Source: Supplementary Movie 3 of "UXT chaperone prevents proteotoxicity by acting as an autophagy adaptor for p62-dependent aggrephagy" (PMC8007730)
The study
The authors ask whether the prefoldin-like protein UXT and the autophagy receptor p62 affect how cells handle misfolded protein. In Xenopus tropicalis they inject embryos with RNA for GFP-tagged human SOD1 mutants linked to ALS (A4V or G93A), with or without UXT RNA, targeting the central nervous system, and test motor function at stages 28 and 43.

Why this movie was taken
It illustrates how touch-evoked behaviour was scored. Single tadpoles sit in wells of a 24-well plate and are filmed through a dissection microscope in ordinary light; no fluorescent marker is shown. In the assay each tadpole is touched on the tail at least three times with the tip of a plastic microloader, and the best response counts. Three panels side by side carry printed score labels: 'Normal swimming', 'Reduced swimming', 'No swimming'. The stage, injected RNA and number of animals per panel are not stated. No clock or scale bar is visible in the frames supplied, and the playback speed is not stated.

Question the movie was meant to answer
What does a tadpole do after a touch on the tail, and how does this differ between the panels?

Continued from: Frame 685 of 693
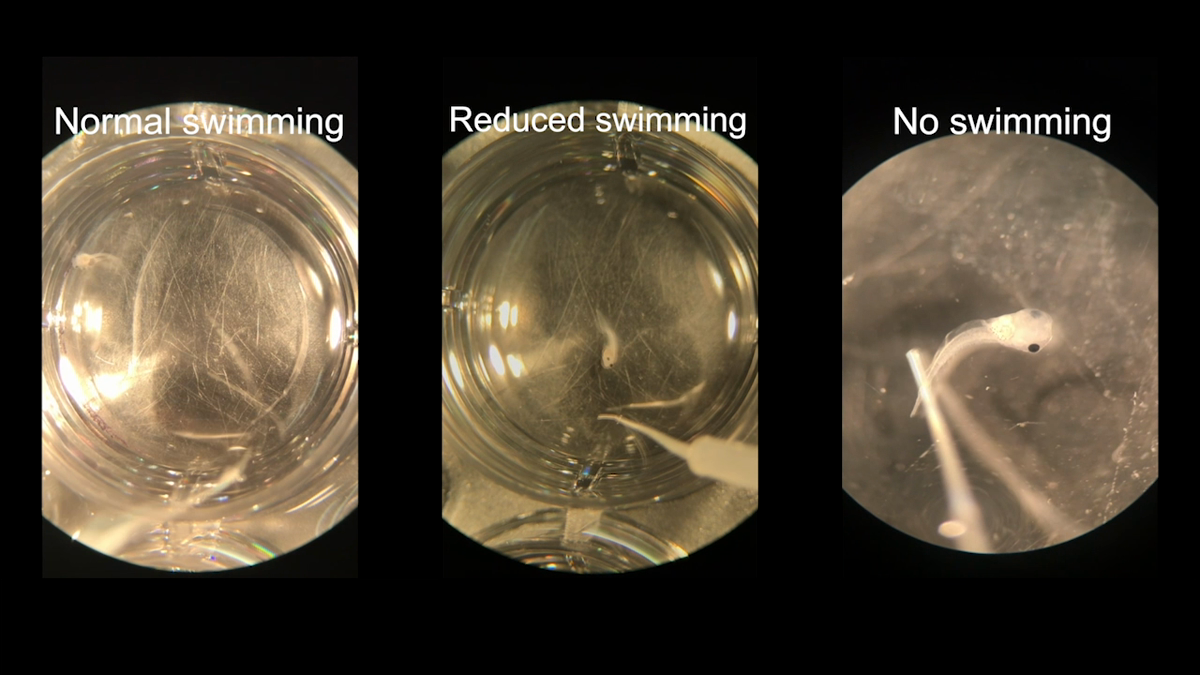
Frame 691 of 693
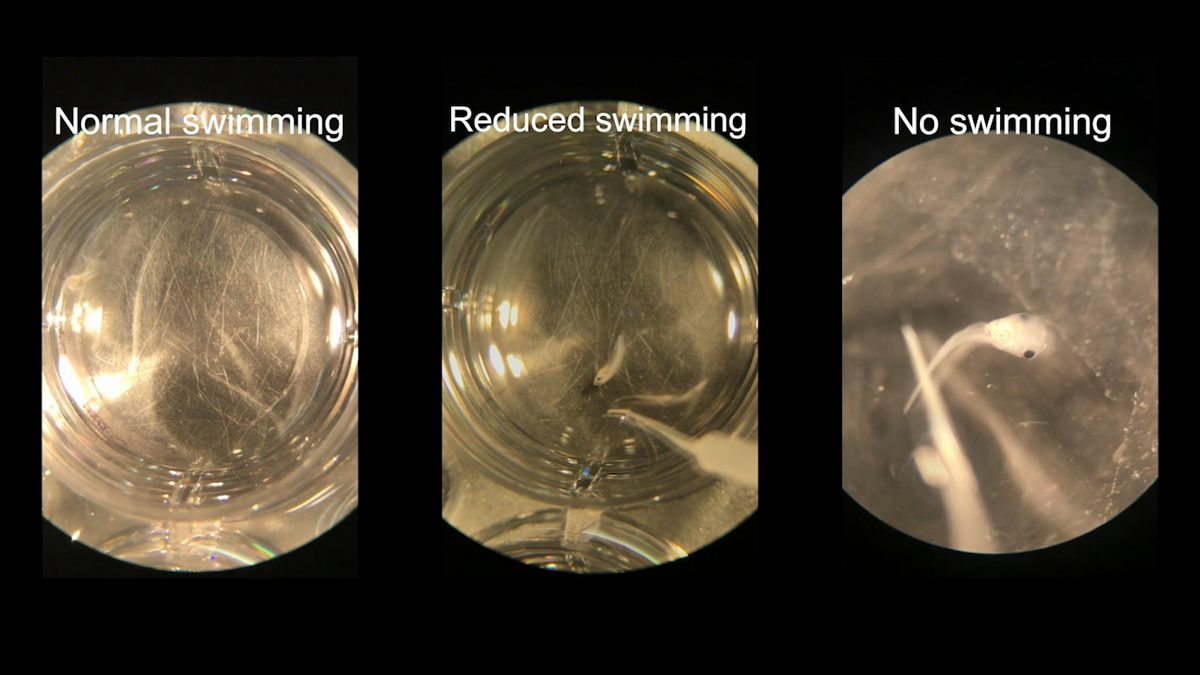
The "Reduced swimming" tadpole gives one clear, self-powered stroke: its body folds into a tight hook, then straightens and turns within a few frames, with its head moving about a fifteenth of the well's width while the probe stays put. Because pushing cannot explain this, its muscle still produces thrust. A bend of this kind probably reflects a strong contraction on one side, but no repeated left-right alternation follows, so the animal turns more than it travels.

The "Normal swimming" panel repeats the tadpole's passage down the far wall after the probe has gone. It becomes hard to make out there, but the earlier showing of the same footage proves that the bout is not ending: the animal goes on round the well.

The "No swimming" tadpole keeps its broad curve as the probe slides along its tail. The tail opens slightly, and the fin narrows as its far eye darkens, probably a passive tilt. Repeated contact again evokes no visible rhythm. These touches still cannot separate failed sensation from failed spinal drive or muscle, nor link either to SOD1.

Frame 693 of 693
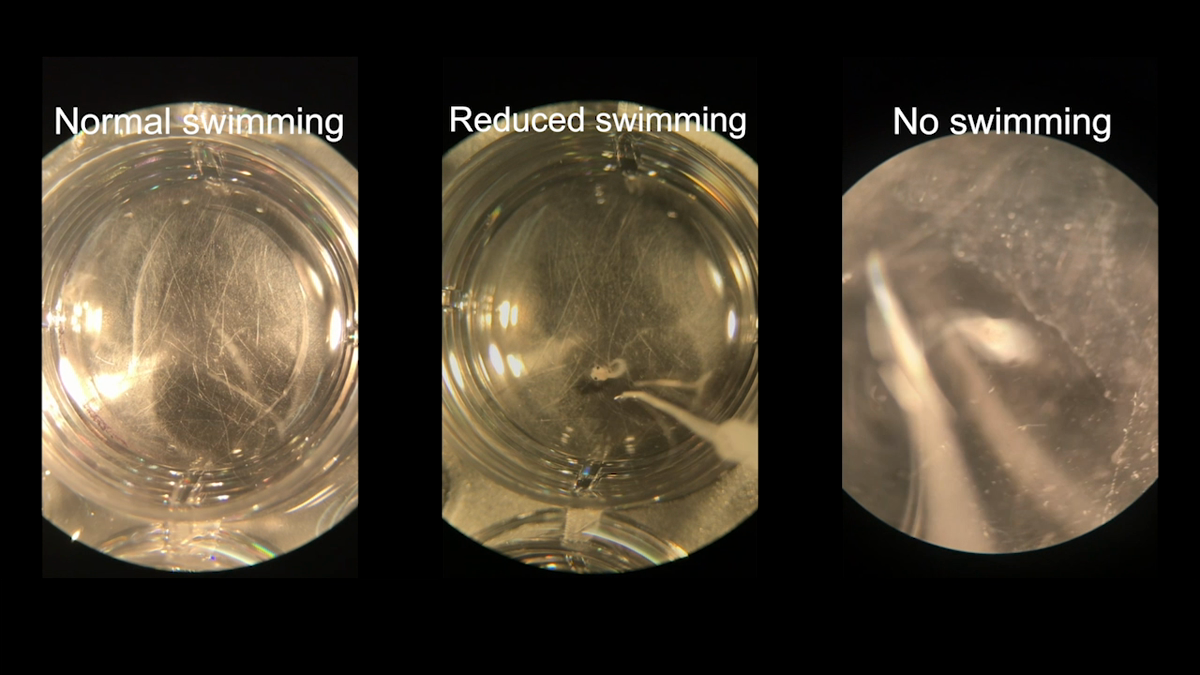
The "Reduced swimming" tadpole folds again: its nearly straight body curls into a tight hook within two frames, while its head barely moves. The probe tip edges closer but still appears separate, so the muscle is probably contracting by itself, though water pushed by the tip could contribute. My last note said no further bend followed that stroke, and one now has. I cannot tell which side contracted, so left-right alternation remains unproven, and the force again yields little travel.

The "No swimming" tadpole shifts slightly tailward as the probe moves the same way, while marks on the well floor stay put. It also blurs although the floor stays fairly sharp, suggesting a change in depth. Probably the probe tugged or lifted it passively; a brief twitch could be hidden because its tail is lost in the blur. No propulsive burst is visible.

The "Normal swimming" tadpole cannot be made out, so nothing new can be judged. The clip ends with strong behavioural contrasts but no evidence locating the failing step.

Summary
A tail touch excites skin sensory neurons. In other work on *Xenopus* larvae, these recruit hindbrain and spinal circuits whose mutual excitation and crossed inhibition turn a brief touch into a longer, alternating swim (PMC6292811). No clock is shown, so times are frame numbers.

The "Normal swimming" panel is one recording of about 259 frames shown more than two and a half times, so it holds three stimuli, not many. The tadpole left after tail contact at 47–63 and 239–259, and after an apparent touch at its head end at 149–153, when it folded to one side, crossed about three quarters of the well in ten frames and went on round it with the probe gone (to about 215). Everything after about 260 repeats these.

The "Reduced swimming" tadpole hooked, straightened and turned, often untouched (63–363), mostly in a small area. It worked its way to a side wall (365–427), flexed its tail there, and later made strong reversible bends (685–691, 691–693).

The "No swimming" tadpole moved mainly with the probe or in stirred water (121–129, 357–391). After a cut to a closer view (515), its tail kept a broad curve through prolonged contact (515–691).

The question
The movie answers this well for the scoring contrast. After touch, the "Normal swimming" tadpole leaves in all three tests and can cross the well. The "Reduced swimming" tadpole bends, turns or makes short shifts, some possibly pushed (551–597, 641–685). The "No swimming" tadpole shows no visible escape during clear tail contact (515–537, 537–597, 685–691), although brief twitches could be missed. Each panel apparently follows one animal. The "No swimming" footage also appears in the paper's Supplementary Movie 5, which is described as an SOD1(A4V)-expressing tadpole that is alive with a normal heartbeat, so death does not explain its stillness. Without a matched control here, the movie cannot show which step fails, that SOD1 caused it, or any effect of UXT.

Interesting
1. The "Reduced swimming" tadpole contracts strongly without touch yet travels little (151–453, 685–693). Its rhythm or left-right coordination may be faulty rather than its muscle lost; abnormal body form could also contribute. That it generates force is fairly sure; the cause is not. High-speed filming with paired left and right ventral root recordings would test alternation.

2. The "No swimming" tadpole holds a broad tail curve during contact (515–691), whereas its tail looked straighter earlier (365, 453). The curve may be passive bending by the probe, sustained one-sided tone or weak muscle. Confidence is low, as views and focus differ. Filming the untouched animal before and after neuromuscular block, then stimulating its muscle directly, would separate these.

3. The "No swimming" tadpole turns slowly without tail beats (453–487) while nearby floor marks stay put. Skin cilia could contribute, so displacement alone may overstate motor function. Confidence is low because residual flow also fits. Tracking it beside floating beads, with swimming paralysed, would test this.

